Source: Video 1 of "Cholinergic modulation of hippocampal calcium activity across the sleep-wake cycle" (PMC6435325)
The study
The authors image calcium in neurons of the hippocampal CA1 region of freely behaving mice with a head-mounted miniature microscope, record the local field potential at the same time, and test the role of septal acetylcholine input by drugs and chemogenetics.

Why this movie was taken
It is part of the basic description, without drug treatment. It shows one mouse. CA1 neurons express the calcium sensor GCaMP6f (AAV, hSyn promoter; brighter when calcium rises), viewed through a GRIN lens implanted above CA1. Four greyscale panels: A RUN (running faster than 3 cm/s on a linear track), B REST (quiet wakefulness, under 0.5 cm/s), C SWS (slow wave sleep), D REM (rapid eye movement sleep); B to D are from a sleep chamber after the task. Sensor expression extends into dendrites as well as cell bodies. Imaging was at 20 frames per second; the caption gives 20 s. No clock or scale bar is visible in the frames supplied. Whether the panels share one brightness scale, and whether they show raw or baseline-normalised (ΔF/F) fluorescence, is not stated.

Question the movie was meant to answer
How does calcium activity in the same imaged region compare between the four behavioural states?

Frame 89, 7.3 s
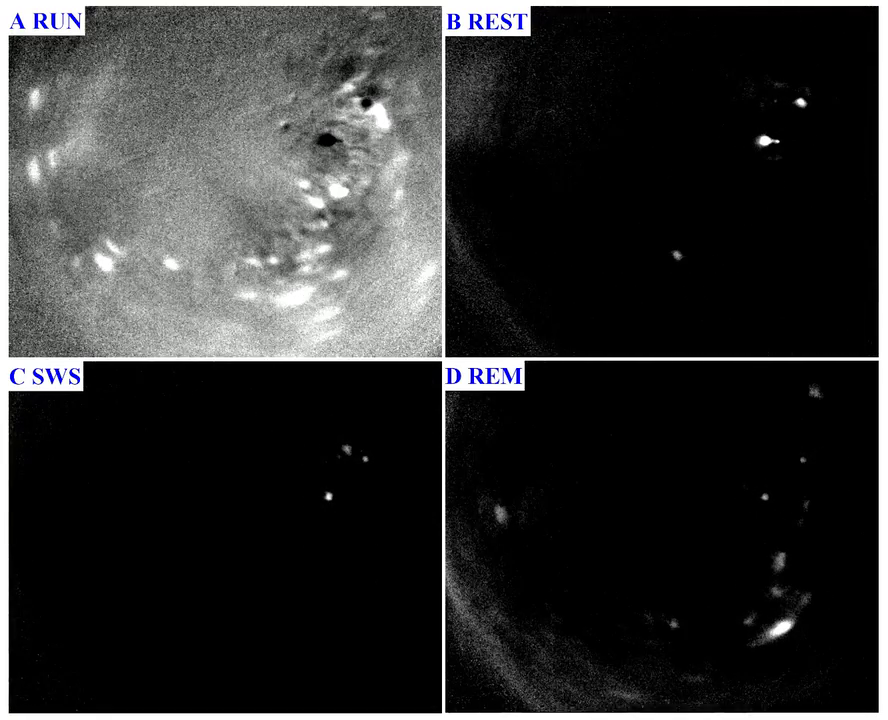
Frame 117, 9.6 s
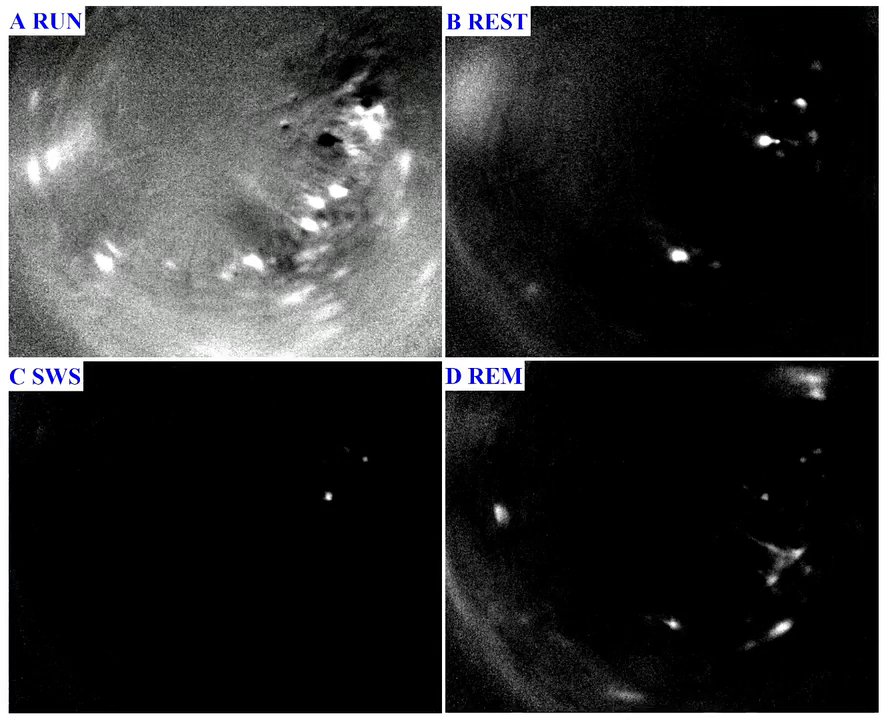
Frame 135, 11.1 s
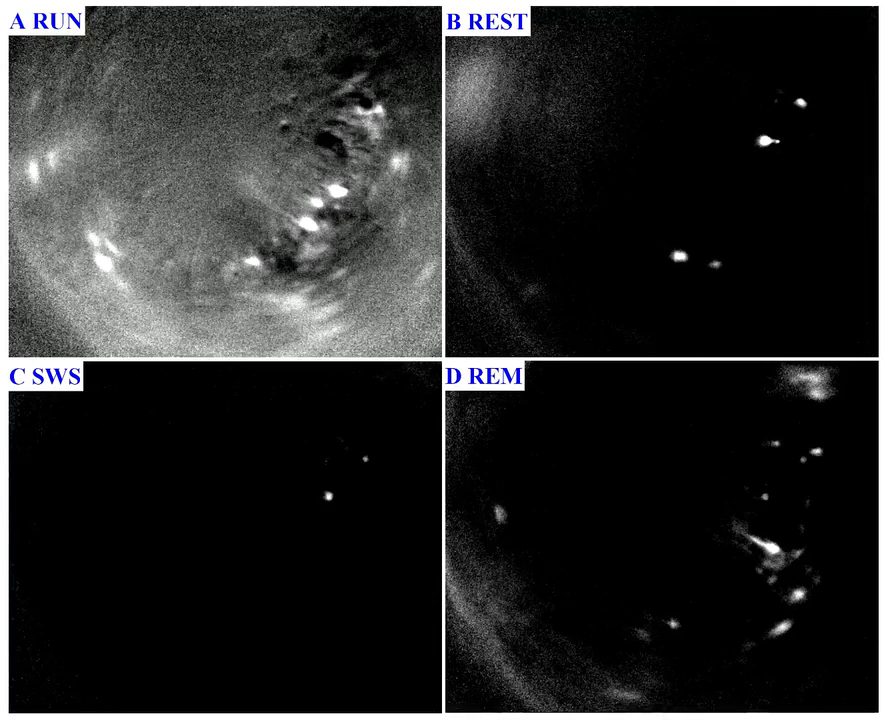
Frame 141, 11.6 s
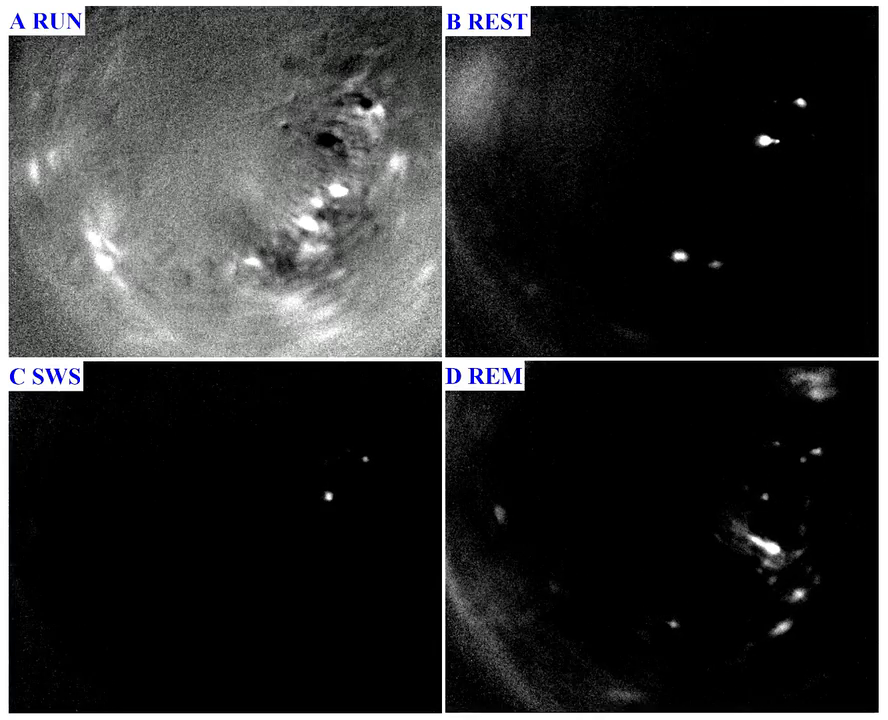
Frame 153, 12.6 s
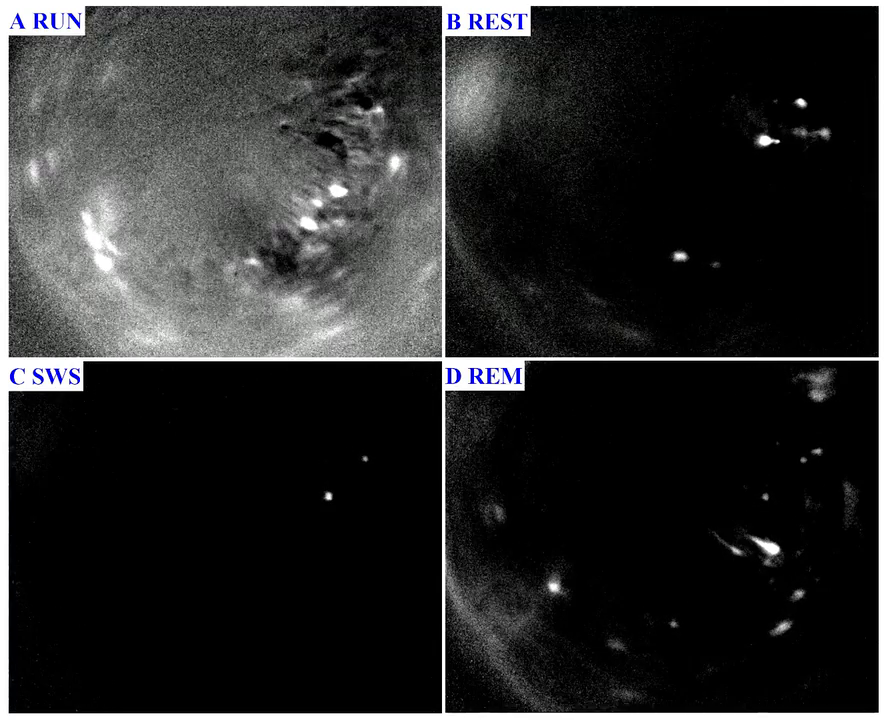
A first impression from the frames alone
A diffuse edge signal rises and falls over many seconds, largely independently of the discrete CA1 cells. Frames: the REST patch starts at about 7.3 s, is brightest near 16.3-16.5 s when few discrete cells are lit, and is much weaker by 20.0 s. In SWS a similar patch in roughly the same place appears at about 13 s and is nearly gone by 18.8 s, while no soma is recruited. REM shows edge haze there at the start, and RUN has its distant active pair with a streak in that area. Knowledge: GCaMP6f transients from brief bursts last about a second or less, so a swell of about 5-12 s needs sustained firing, slow network or vascular change, or focus drift. Inference: this may be an out-of-focus cell group or neuropil with its own slow rhythm, seen at the same site in several states. It is the largest slow change in SWS, so calling SWS silent may miss activity outside the focal plane. The rough agreement in timing between REST and SWS, which are separate recordings, may be coincidence or a processing effect.

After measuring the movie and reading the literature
Slow, drifting edge glow in resting hippocampus
In one mouse, a blurred glow at one edge of the hippocampal view brightens for many seconds in the quiet-rest clip and the slow-wave-sleep clip, and in the rest clip only it creeps along the edge while focused cells stay put, most likely because out-of-focus neurons switch on in sequence, though the cause was not tested.

Some limits come first. The cause of the glow was not tested: this movie has no calcium-independent channel, aligned LFP, raw signal or scale, and there is one event per state in one mouse.

The observation itself holds. A blurred patch at the field edge swells in 2 of 4 panels. In REST it climbs from about 7.3 s, peaks at 14.3 and 16.5 s and fades by 20 s; in SWS it shows from about 13 to 19 s at the same place. In the SWS clip it makes up 82% of above-baseline display signal, but that panel is heavily clipped, so its true start and end are unknown.

The first reader missed that the REST patch moves. It sits still until about 12 s, then its centre shifts until it is 48 pixels further down the edge by 20 s, with both borders advancing. The SWS patch does not move. By the same kind of tracking, 0 of 29 focused blobs drift comparably, the lens-edge arc is still and other cells stay sharp, so whole-field motion or focus change is not enough. A sliding shape fits the middle of the passage better than a fade between two images, but two fixed sources already explain 99% of it. Sequential activation of neighbours is as good an account as travel.

The slow timing needs no special mechanism. Some focused cells stay bright for 6 to 12 seconds, and the paper's average events decay over roughly 10-20 s. Slow broad patches also occur in 6 of 8 panels of the other two movies, mostly single-peaked in 3; none of these drifts as a single patch. Drift is thus 1 of 12 panels. Independence from focused cells holds in SWS only; in REST the two rise together (r=0.72). The REST-SWS timing match rests on one swell each and is no evidence of a shared cause.

The best reading is out-of-focus CA1 neurons or neuropil, a background well known in one-photon endoscopy (PMC5871355). A narrower reading is the Ca2+ microwave seen after hSyn-AAV indicators in CA1 (PMC11265795). The injection here, 1 µL at about 10^13 per mL, fits that risk. The single drifting event, smaller apparent size, stationary SWS patch and unseen cell-to-cell recruitment count against it; I give it about 20%.

The paper's text and figures that I opened do not report the patch. Rates come from hand-reviewed components and neuropil from ripple-triggered averages, so a slow local swell would not show. The movie does not challenge the low SWS event rates; it shows only that, in this clip, focused cells are not the whole signal.

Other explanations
1. Virus-related Ca2+ microwave (about 20%, inside the 80%). For: 1 µL hSyn AAV at about 10^13/mL in CA1 matches the published risk recipe; slow confined plateau. Assumed scale 0.8-2 µm/px gives roughly 4-10 µm/s against 5-25 published. Against: drift in 1 of 12 panels and in 1 of 2 patch events; size about 55-180 µm, edge-truncated, against 200-300 µm; viral GCaMP6f in CA1 not tested there; recruitment of resolved neighbours not visible.
2. Vascular, haemodynamic or pH change (about 8%): a local, multi-peaked, moving brightening fits poorly, but cannot be excluded without a calcium-independent channel.
3. Focus drift or motion (about 5%): sharp somata, static arc, 0 of 29 drifting blobs argue against; local tissue tilt at the edge is not excluded. Persistent-spot x position correlated with the REST patch (r=0.75, spread 0.36 px), while the patch moves in y.
4. Baseline-subtraction or display artefact (about 7%): panels look subtracted and clipped (spots bright elsewhere are dark in RUN). It can shape onset and size; it would not readily make a moving patch.
5. A common cause for REST-SWS timing: r=0.74, circular-shift p=0, but each clip has one swell and REST starts about 5 s earlier and outlasts SWS; SWS-REM also gave r=0.70, p=0.04. With separate clips these are best read as coincidence, not proof of it.

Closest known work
PMC5871355 (CNMF-E; passages opened), the nearest for the likeliest reading: one-photon microendoscope data contain large blurry background fluctuations from out-of-focus neurons, neuropil, vessels and focus drift. Same optics and kind of signal. Left as new: one instance at a fixed site in REST and SWS, drifting in REST.
PMC11265795 (aberrant hippocampal Ca2+ microwaves; opened): after hSyn AAV indicators in CA1, confined plateau-like waves recruit neighbours and move at 5-25 µm/s, diameter 200-300 µm, dependent on titre and expression time. Same: region, promoter, titre, volume, slow confined plateau. Differs: two-photon with visible cell-to-cell recruitment; GCaMP6m/s, 7f, R-CaMP; here blurred, smaller, edge-cut, only one drifting event.
PMC5771682 (infraslow fluctuations in rat hippocampal evoked responses; opening of abstract only): slow variability, no imaging.

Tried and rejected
Own slow rhythm: untestable, one main swell per clip. Unusual kinetics: rejected. Whole-field motion or defocus as sole cause: rejected. Earlier two-soma control: y slopes 0.2 and -0.1 px/s but x slopes 0.44 and 0.59 px/s and a 3.8 px y range in one, so I widened it to 29 blobs. REM persistent-spot controls were contaminated by neighbouring activity. REST-SWS synchrony: not accepted as evidence. Drift in other movies: merged separate cells. RUN drifts of 56-58 px are also multi-cell (single-peaked in 13-18% of frames, against 83% for REST).

